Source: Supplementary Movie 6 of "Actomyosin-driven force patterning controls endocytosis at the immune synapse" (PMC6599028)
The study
The authors place primary B cells from mouse spleen, carrying a B-cell receptor specific for hen egg lysozyme (HEL), on soft polyacrylamide gels (about 500 Pa) coated with antigen. They study the forces the cells exert and how they take antigen from the gel.

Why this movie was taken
It follows the antigen during contact between one B cell and a gel coated with fluorescently labelled HEL (probably Alexa 555). HEL fluorescence is quenched while it is linked to the gel and is detected only once it detaches, so signal in this channel reports detached antigen. Two panels show the same field: left, what looks like a transmitted-light view; right, what looks like the HEL fluorescence in greyscale. The printed clock appears to be minutes:seconds, from 00:00 to 04:45, about 5 s per frame. A white scale bar is drawn at lower left; its length is not stated for the movie.

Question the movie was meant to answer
Does detached antigen signal change while a B cell is in contact with the gel and, if so, when and where?

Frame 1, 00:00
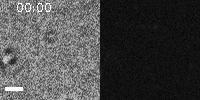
A B cell collects antigen from surfaces through its B-cell receptor (BCR), a membrane-bound antibody that here recognises HEL. In other work, BCR binding triggers Src-family kinase and Syk signalling, actin remodelling and spreading into an immune synapse. Receptor microclusters gather there, and myosin II-driven forces help pull antigen loose for endocytosis. Antigen can also be freed by enzymes secreted from lysosomes, mainly when it is too firmly tethered to be pulled off. Internalised antigen is processed and presented on MHC II to recruit T-cell help. The gel, at about 500 Pa, is soft enough to yield under the cell's pull, and its HEL stays quenched until it detaches, so the movie asks when and where a B cell frees antigen. The signal alone cannot separate pulling from enzymatic release, nor show that the antigen has been internalised.

At 00:00 the antigen appears to be still tethered: the HEL channel is almost uniformly dark, with only a hint of a spot barely above noise. No B cell is recognisable in the noisy transmitted-light view. A small, contrasted body at the field's edge lacks the smooth, round, haloed outline of a cell and is probably debris or a gel feature; a much fainter mark nearer the middle is too indistinct to identify. This is effectively the baseline before detectable extraction.

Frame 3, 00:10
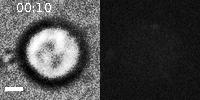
A B cell has reached the gel and is probably making its first contact with the antigen, but localised extraction is not yet detectable. The field is still empty of it at 00:05, and by 00:10 it is a complete, rounded body. An arrival within 5 s fits a cell settling or drifting in from the medium better than one crawling or spreading. Its smooth, round outline and thick halo suggest that it is still tall and not yet flattened, although focus contributes to this look, so firm adhesion cannot be confirmed.

BCRs at the cell's underside may already be binding HEL, but signalling, actin remodelling and force build-up usually need longer. The HEL channel gains a dim, even haze across the cell's footprint, about a third above background. Because this haze arrives with the cell and shows no local sites, it could be the cell's own fluorescence or HEL it already carried, so it is weak evidence of release. The one faint spot was there before the cell, so this cell did not release it.

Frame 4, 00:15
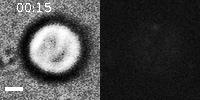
The B cell is still settling onto the gel and has not locked into a spread synapse. Over 5 s the whole body shifts by roughly a tenth of its diameter, while the small debris beside it stays almost in place, so the cell itself moved rather than the field. It stays round, with no lamellipodium and no widening of its outline. The mottled pattern inside pales but keeps much the same arrangement, so the cell probably slides or drifts without turning much. Drift on no bonds or a few weak ones fits this better than rolling or active crawling, though a small, hidden contact could already exist underneath.

Any BCRs now binding HEL have not yet produced a detectable local release: the HEL channel keeps the dim, even haze that came with the cell, with no clear patch beneath it. The faint earlier spot keeps its place while the cell moves, which suggests that it belongs to the gel.

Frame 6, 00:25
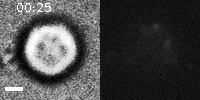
The B cell is probably now freeing its first antigen, 15 to 20 s after arriving. By 00:25, weak HEL patches lie in a broken arc beneath one side of the cell, toward its edge, above a dim haze that is itself rising across the footprint. Detachment in patches suggests a few separate BCR contacts under load rather than an organised central synapse. Small actin-driven protrusions may be pulling on HEL; drag from the moving cell could also tear bonds, since it shifts by about an eighth of its diameter between 00:20 and 00:25, away from the signal. Enzymatic release seems less likely so early: in primary B cells on antigen-bearing bilayers, most lysosome exocytosis came about 30–45 min after contact (PMC8589448).

The cell remains round and no wider, so extraction, if real, begins before visible spreading. The new patches are barely above noise and need to persist. The older gel spot beneath the cell's edge also looks a little brighter, but by too little to say that the cell is adding detached HEL there.

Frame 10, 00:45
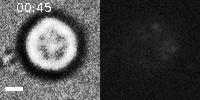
The B cell is probably still freeing small amounts of HEL, but through contacts that come and go rather than a maturing synapse. The peripheral arc persists on the same side, which strengthens the case for real extraction. Its pattern is unsteady, however: it nearly fades into haze at 00:35, then recovers as a clearer patch near the cell's edge by 00:40. By 00:45 that patch has changed position and become more diffuse. Such turnover fits short-lived BCR contacts pulling at different sites, perhaps on actin protrusions. Freed HEL held on a moving cell surface, diffusion, or changes in height relative to focus could also contribute.

The cell drifts gradually by about a tenth of its diameter, now back over the older spot, so its grip remains loose and drag could still load bonds. Its outline flattens slightly on one side at 00:30–00:35, then rounds up without widening: deformation or rolling, not spreading. No central HEL cluster has formed, so gathering of antigen is not yet evident.

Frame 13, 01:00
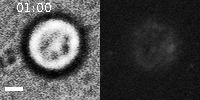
The B cell is freeing more HEL, and detached antigen now lies around most of its periphery. Signal over the whole footprint rises by about two-thirds between 00:45 and 01:00, much of it by 00:50, so this is a real gain and not only a change of pattern, although a focus change could add to so abrupt a step. Until 00:45 HEL lay mainly in patches on one side. From 00:50 a faint, uneven ring appears, and by 01:00 it can be followed around most of the cell, with weaker haze inside. The ring sits within the outline, roughly three-quarters of the way from centre to edge. That fits a ring of small peripheral contacts beneath a cell that is still round and no wider; HEL held by BCRs and spreading along the lower membrane could also produce it. In other B cells on supported bilayers, more than 80% of antigen clusters were extracted outside the central zone (PMC12107191).

The side that released HEL first stays strongest: its patch is compact at 00:50, then elongates and blurs by 01:00, probably as local release and dispersal compete. The cell shifts by less than a tenth of its diameter while fixed gel spots barely move, so drag remains a possible contributor. No central cluster has formed.

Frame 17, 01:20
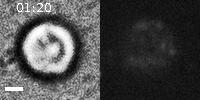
The B cell is probably still freeing HEL, but through small, changing sites, and it has not consolidated them into a synapse. Detached HEL does not clearly accumulate: it stays faint, and the ring breaks into patches, strongest on the side that released first. There, two patches at 01:05 give way to one compact spot at 01:10, a diffuse patch at 01:15 and a close pair of spots by 01:20. Local release probably competes with dispersal along the membrane, although focus changes could mimic some of this.

Between 01:15 and 01:20 the cell shifts by about an eighth of its diameter, away from that side, while debris farther off stays put. The outer spot hardly follows and ends at the cell's trailing edge, suggesting a contact or membrane tether still anchored to the gel. Drag is therefore a plausible contributor to release here. The cell remains round and unspread, with no central HEL cluster.

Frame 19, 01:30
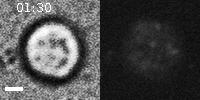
The B cell is probably still held at the side that first released HEL, but its grip remains loose. It moves back toward that side by a little under a tenth of its diameter. By 01:25 its far edge has drawn inward while the near edge and outer HEL spot hardly move; by 01:30 the cell has rounded out again, with the spot back beneath its edge. This fits a local contact or tether anchored to the gel, with the body swinging around it, although rolling or cortical contraction could do the same.

Detached HEL remains faint but is less confined to the rim: small spots and haze now lie across the cell's footprint, including a new spot near its centre at 01:30. BCRs may be engaging the gel beneath the cell or carrying freed HEL inward, but a single-frame spot is no synapse cluster, and focus changes could add to the haze. The cell has not clearly spread.

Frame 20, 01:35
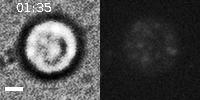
The B cell is probably testing the gel through several short-lived contacts under its body while keeping its longer-lasting one at the side that first released HEL. That outer HEL patch stays beneath the cell's edge, now compact where it was a close pair. The spot near the centre at 01:30 is gone, so it was not the start of a central cluster. Instead, faint spots appear on the opposite half of the footprint, with haze between them. Separate BCR contacts could be freeing HEL there, or HEL already on the membrane could be regrouping; at this signal level, neither is certain.

The cell also draws in a bulge along one margin, becoming rounder and slightly smaller in outline as its body shifts by about a twelfth of its diameter. Cortical actomyosin tension could do this, as could rolling, and the rearranged interior fits rotation or a height change. Retraction is the opposite of spreading, so a mature synapse is still not evident.

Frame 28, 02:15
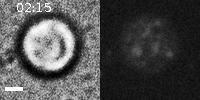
The B cell probably now frees HEL at several more sustained contacts beneath its body, and not only at its original outer one. That outer spot stays under the same edge, while a weak near-central patch recurs from 01:50 onward. By 02:10 and 02:15, clearer spots near the centre and in the opposite half stand out from the haze, so local detached antigen has probably increased. BCR microclusters pulling on the gel could do this, as could freed HEL clustering on the membrane. The spots remain separate, without one central cluster.

The cell also deforms actively: it flattens one margin at 01:40, bulges at 01:50, elongates at 01:55 and is round again by 02:00. The halo breaks beside the outer contact at 01:50, perhaps marking a brief protrusion. Changing cortical actomyosin tension against local adhesions fits these reversals better than rolling alone. They also make the retraction at 01:35 look like one transient fluctuation. The outline has not widened, so spreading is still not evident.

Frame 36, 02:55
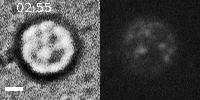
The B cell is probably still freeing HEL at several small, separate contacts, with sites turning over faster than they mature. The near-central spot recurs through 02:40 but is not distinct at 02:50, so my "more sustained" contacts last tens of seconds at most. HEL regroups by 02:55 into a compact patch in the opposite half and a pair on the outer-contact side, one spot still near the edge. Total detached HEL is about 15% higher than at 02:15, with most of the gain before 02:30 and a plateau after it, so the later changes are mainly regrouping. The cell stays almost in place until 02:50, so drift cannot explain the earlier turnover; it then shifts by about a twelfth of its diameter. Local release and regrouping of BCR-bound HEL fit, as does late rotation of the cell carrying HEL on its membrane. No central cluster forms.

The cell's shape also fluctuates: it becomes angular, with flattened margins, at 02:35, rounds by 02:50, then turns slightly lobed at 02:55. Its interior pattern holds broadly steady until 02:40, arguing against continuous rolling, then reorganises at 02:50. Cortical actomyosin contraction is a plausible driver of the shape changes, though rotation or a height change could rearrange both interior and HEL. The cell has not spread.

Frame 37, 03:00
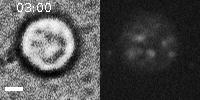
The B cell now holds detached HEL in about five separate clusters, the most distinct array so far, and this is mainly regrouping: total signal is essentially unchanged from 02:55. There was then one compact patch in the half opposite the outer contact and a pair on the contact side. By 03:00 the opposite half has two clear spots and a diffuse patch, while haze along the adjacent margin fades. That fits scattered HEL gathering into BCR clusters, with any new extraction too small to show in the total; better focus could sharpen spots too. They remain separate, with no central cluster.

The cell shifts by about a fourteenth of its diameter, while gel debris and the old gel spot stay put. The contact side again holds two spots, the outer one close to where a faint spot lay at 02:55, but the frames are too far apart to tell whether they travelled with the cell or re-formed. The HEL does not move as a rigid pattern, so rotation alone is unlikely, although the interior rearranges again. The cell's lobes smooth into a round outline without widening, perhaps as cortical tension evens out, and it has still not spread.

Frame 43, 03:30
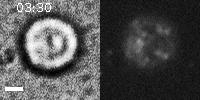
The B cell keeps freeing HEL and gathers it into a shifting array rather than one synapse. Total detached HEL rises by about a fifth between 03:00 and 03:30, so release continues alongside regrouping, although a slow focus change could add a little. The five clusters at 03:00 regroup almost every frame: they blur at 03:15, at least five separate again by 03:20, and by 03:30 they form a loose ring around a dimmer centre, with the broadest haze opposite the outer contact.

By 03:30 the cell shifts slightly toward its outer contact, while the HEL there lies farther in from the edge. Cortical actin flow could carry BCR-bound HEL inward, as could merging of neighbouring clusters; either way, this HEL does not simply travel with the cell.

The outline turns angular from 03:10 to 03:25, then partly rounds without widening, suggesting changing cortical tension at local adhesions. Its interior stays mostly recognisable from 03:10 while the HEL regroups, making whole-cell rotation a less likely cause.

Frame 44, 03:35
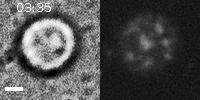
The B cell probably gathers detached HEL into sharper clusters this interval, including one near its centre, but still forms no single synapse. The dim-centred ring at 03:30 did not last: the broad haze opposite the outer contact breaks up, and a compact near-central cluster is now the strongest, surrounded by about five smaller ones, including a third on the contact side. With no rise in total signal, regrouping fits better than a burst of extraction.

If the central cluster came from that haze, it moved inward by roughly a seventh of a cell diameter in 5 s. For a B cell about 6 μm across, that is some 10 μm/min, against the 1–2.4 μm/min at which antigen microclusters move inward in other primary B cells (PMC9142150). Merging or local release is therefore more likely than actin flow carrying it.

The cell shifts about a twentieth of its diameter away from the outer contact, while one contact-side HEL spot nearly stays put, perhaps still gel-anchored. Its interior reorganises, so rotation or a height change regains plausibility. It remains unspread.

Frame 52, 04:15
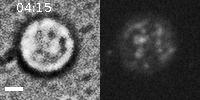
The B cell keeps freeing HEL at many small sites, and total detached antigen rises by about 15% between 03:35 and 04:15. The near-central cluster at 03:35 did not start a synapse, since it is gone by 03:40. HEL gathers into broad patches in the half opposite the outer contact by 03:50–03:55, breaks into many small spots at 04:00, and by 04:15 forms clusters on both sides of a dim gap, with arcs near the margin. The gradual gain suggests slow continued extraction, while the changing pattern means that HEL already freed also regroups.

From 03:40 to 04:10 the cell's interior stays recognisable while HEL rearranges, so whole-cell rotation is again a less likely cause than BCR cluster turnover, cortical flow or local release. One HEL spot at the outer-contact edge holds nearly the same place from 03:50 to 04:15, probably marking a longer-lived gel attachment.

The cell flattens one margin at 04:00–04:10, then rounds, plausibly through changing cortical tension. It is only a few percent wider, too little to call spreading.

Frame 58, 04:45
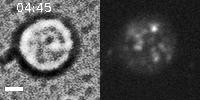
The B cell ends the movie with its most intense HEL cluster yet, formed mainly by gathering antigen that was already detached. It lies about two-thirds of the way from centre to edge. HEL builds up in that neighbourhood by 04:35 as paired spots, which shift slightly by 04:40 and give way to one compact, intense spot by 04:45. Signal in the surrounding area hardly changes in that last step, so merging of BCR-bound HEL, or sharper focus, fits better than a final burst of release. The peak lasts only one frame. The adjacent margin flattens as it appears, hinting at local cortical tension. Elsewhere clusters keep regrouping, while HEL recurs near the outer-contact edge, consistent with a lasting attachment. Total signal changes little after 04:15.

Across the movie, then, detached HEL appears 15–20 s after contact, first near one edge, then in a broken peripheral ring and at many shifting sites, with the total rising about fivefold after 00:25. The early onset and scattered sites fit pulling by individual BCR contacts better than secreted enzymes, but this movie measures neither force nor internalisation. The cell never clearly spreads or gathers HEL centrally.

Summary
A B cell uses its B-cell receptor (BCR) to bind HEL on the gel. In other work, actin and myosin forces or secreted enzymes then free antigen for endocytosis. Here, the gel is almost dark at 00:00, and a round cell arrives by 00:10 with a dim, even haze. Weak detached HEL appears in patches beneath one edge by 00:25 and recurs on that side at 00:45. It forms a broken ring inside the outline by 01:00 and reaches scattered sites across the footprint by 01:35. About five clusters stand out at 03:00; they then regroup repeatedly, and many bright clusters cover the footprint by 04:45.

Small contacts probably release HEL while the membrane disperses and gathers it. The cell shifts and deforms, suggesting changing cortical tension, but its outline widens by only a few percent and no lasting central cluster forms. Total signal rises in stages: quickly to 01:00, little until about 01:45, then steadily to about 04:15. Transmitted light does not resolve the true contact area.

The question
Yes. Detached HEL increases during contact, starting 15–20 s after the cell arrives. Total signal over the footprint rises about fivefold between 00:25 and 04:45. It goes from weak, one-sided patches at 00:45 to scattered signal at 01:35, distinct clusters at 03:00 and the strongest cluster at 04:45. Apart from faint fixed spots elsewhere on the gel, it stays within or close to the cell's footprint, first near one edge and later at many sites.

The movie answers "when and where" clearly for this cell, although the first frames with signal are near noise and focus affects individual spots. Background and fixed gel spots outside the cell also brighten slowly, so a focus change or gradual unquenching may add to the rise, but not explain its place or size. The source is only partly explained: moving clusters may be new release or regrouped HEL. The movie does not separate pulling from enzymes, show internalisation, or include a control cell. In a companion traction movie of the same study, a cell labelled as lacking myosin II shows almost no force where a wild-type cell pulls strongly, which makes pulling plausible here without proving it.

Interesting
First, detached HEL increases without central gathering or visible spreading. Extraction may not need a mature synapse. Five minutes could be too short, but in a companion movie of another cell, what looks like the same antigen signal is still scattered or rim-like after 28 minutes. I am fairly sure of the pattern but unsure of the cause. Imaging with labelled BCR and actin, with and without myosin II or Arp2/3 inhibition, would test this.

Second, the strongest cluster at 04:45 lies close to the faint gel spot already present at 00:00, where HEL also recurs in most earlier frames. The cell may extract best where antigen is dense or loosely tethered, or the overlap may be chance. My confidence is low. Mapping antigen beforehand with an unquenched label would help.

Third, HEL recurs at the first-release edge within a tenth of a cell diameter of the same place on the gel in about three-quarters of frames after 00:50, although the cell moves by up to an eighth of its diameter between frames. It wanders inward at times and returns, so either one lasting anchor or repeated contacts at a favoured site could explain it. The HEL footprint as a whole follows the cell. I am moderately confident; interference reflection and traction imaging could test it.

